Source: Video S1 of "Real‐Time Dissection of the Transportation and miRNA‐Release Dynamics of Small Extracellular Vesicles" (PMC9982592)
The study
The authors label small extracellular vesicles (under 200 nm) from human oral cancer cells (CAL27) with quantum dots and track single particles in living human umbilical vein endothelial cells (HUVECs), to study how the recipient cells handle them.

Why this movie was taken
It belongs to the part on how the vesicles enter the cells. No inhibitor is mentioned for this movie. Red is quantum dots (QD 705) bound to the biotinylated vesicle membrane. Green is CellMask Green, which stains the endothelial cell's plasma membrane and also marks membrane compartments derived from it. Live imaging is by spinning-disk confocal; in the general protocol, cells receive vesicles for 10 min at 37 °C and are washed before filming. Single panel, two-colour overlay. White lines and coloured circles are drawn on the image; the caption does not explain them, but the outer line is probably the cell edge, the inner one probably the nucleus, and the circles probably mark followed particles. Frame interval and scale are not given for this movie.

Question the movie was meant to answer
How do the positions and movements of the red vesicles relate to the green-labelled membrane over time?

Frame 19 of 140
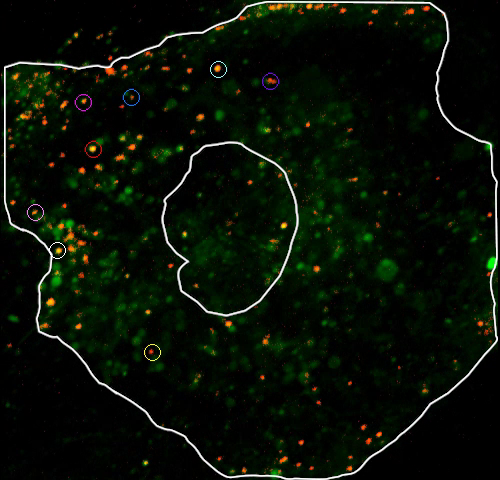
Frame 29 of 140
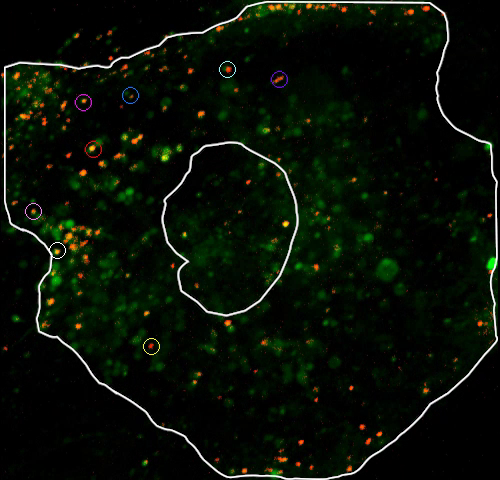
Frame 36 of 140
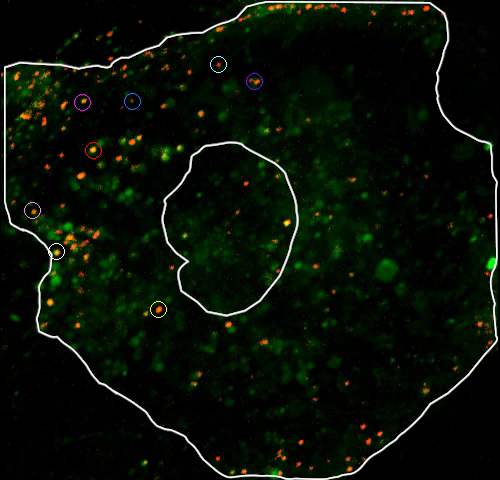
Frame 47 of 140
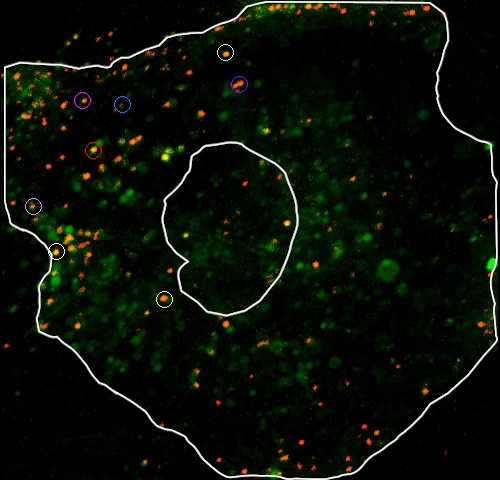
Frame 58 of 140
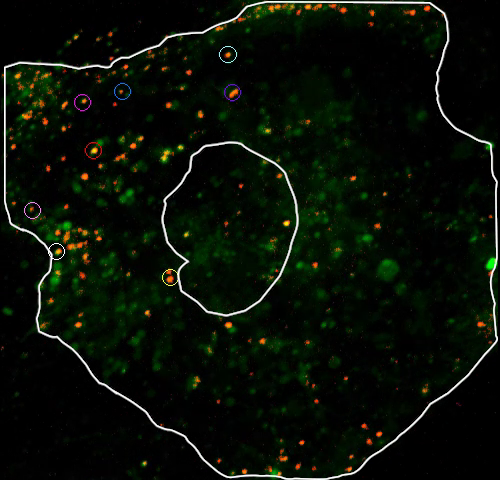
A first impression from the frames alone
The longest-travelling vesicle lacks a distinct CellMask spot. Frames: the vesicle that travels farthest among the followed ones has strong quantum-dot signal but no distinct CellMask punctum during its run, while the clearest CellMask-positive vesicles are anchored or move in short reversals. Inference: long transport may use a compartment poor in CellMask, such as a small endosome, one formed before staining, or one whose label was sorted away; movement along the cell surface is also possible. One runner is too few for a rule, and weak label could simply be below detection.

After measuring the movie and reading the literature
Farthest-moving vesicle shows little membrane dye at first
One circled cancer-cell vesicle, the farthest-moving of eight, shows no membrane dye above colour leak before and during its fastest dash but somewhat more green afterwards, and among 202 scored vesicle tracks none of the ten widest-ranging is this poor in dye, so dye-poor carriers are not a rule for long transport.

Tests that came out against the claim come first. A rule that long transport uses dye-poor carriers needs dye-poor vesicles among the far movers. Of 202 tracks scored at matched red brightness, 18 are as poor in green as the runner; 17 of these are among the 154 shortest-ranging and none among the 10 widest-ranging. There is a weak negative correlation (rho -0.15, p=0.037; raw ratio -0.21, p=0.002), which loses significance once brightness and track length are controlled (-0.11, p=0.09). Tests that would name the compartment, such as raw channels, z stacks, Rab markers or a surface quencher, cannot be run here.

What is seen is one vesicle. The yellow-ringed one moves farthest of eight, about 80 pixels, with a dash in frames 29-37 and a slow approach to the nuclear outline.

Its lack of green is half right. A green spot travels with it and brightens as the run starts. Much of that is colour leak: green follows quantum-dot blinking (r=0.88), 103 tracks behave likewise, and red-only movies show green in red pixels. Red also clips when the vesicle brightens.

Comparing only unclipped pixels of equal red, green in frames 33-36 is 13, 30 and 50 for three red levels, against 14, 29 and 41 before the run. A resting CellMask-positive neighbour gives 56, 88 and 116, so the measurement can detect dye. Up to frame 36, then, no clear dye is present above leak.

After frame 37 the picture changes. Green rises to 34, 58 and 86 in frames 43-53 and is 17, 41 and 72 in frames 54-57. I first put this down to static green structures on the path. A direct test went against me: with the runner absent, those places are at most 4 units above their surround. Weak real dye, a green neighbour moving with it, or saturation effects remain. Saturated spots in general show similar green (27, 53 and 79). Dye pick-up is possible but not shown.

The source paper reports the directed run and says nearly all vesicles colocalise with CellMask; its control internalisation plots, about 89%, leave room for a dye-negative minority. It does not relate dye to distance in what I read. A baculovirus study with the same dye describes similar slow-fast-slow entry.

My reading, about 60% likely, is an ordinary endosomal run with dye below detection at first in a leaky, clipped overlay. Interest is low.

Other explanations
1. The runner gains real CellMask, or a moving dye-positive neighbour travels with it, from about frame 37 (about 25%). For: excess at matched red not explained by static green. Against: it partly falls in 54-57, and saturated spots generally show similar green (27/53/79). Fusion is not shown.
2. Long transport favours a CellMask-poor compartment (about 5%). For: weak negative correlations (rho -0.15, p=0.037; raw -0.21, p=0.002) and the runner's lowest G/R among eight rings. Against: 0 of 10 widest-ranging tracks at the runner's floor, 17 of 154 short-range tracks there, and -0.11, p=0.09 after control.
3. Endosome formed before staining or diluted dye: a possible cause within the 60%, untested. The paper stains cells before adding vesicles, which argues against the former.
4. Surface movement (about 5%): untested, no z; the dash to the nuclear outline fits the paper's stage 2.
5. Tracking switch (about 5% or less): positions continuous, nothing left behind in frames 31-38.

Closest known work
PMC9982592 (source, opened): nearest; same vesicles, directed slow-fast-slow run and near-complete CellMask colocalisation. Left as new: only a test of dye against distance in this one movie, which does not support a rule.
PMC5420409 (opened): quantum-dot baculovirus entering Sf9 cells with CellMask-labelled vesicles, slow-fast-slow; different cargo and cell, no dye-negative runners in the passages read.
PMC5699187 (opened): CellMask-type dyes can mislead vesicle-uptake studies through contaminants; a different problem.
PMC4071412 (abstract only): motor-driven endosome transport, background.

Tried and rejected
Raw green doubling as proof of dye gain: rejected, since leak and red clipping raise it. Overlap with static green patches as cause of the frame 37-57 excess: tested and rejected. Green-to-red offset: mostly below about 0.4 px, uninformative as channel timing is unknown. Clip-corrected fits alone: amplitude and width trade off, so matched unclipped pixels were preferred. Rule of distance against dye: weak raw correlation, not significant after control, and counts against it. A check failed with a syntax error and was rerun as a check.

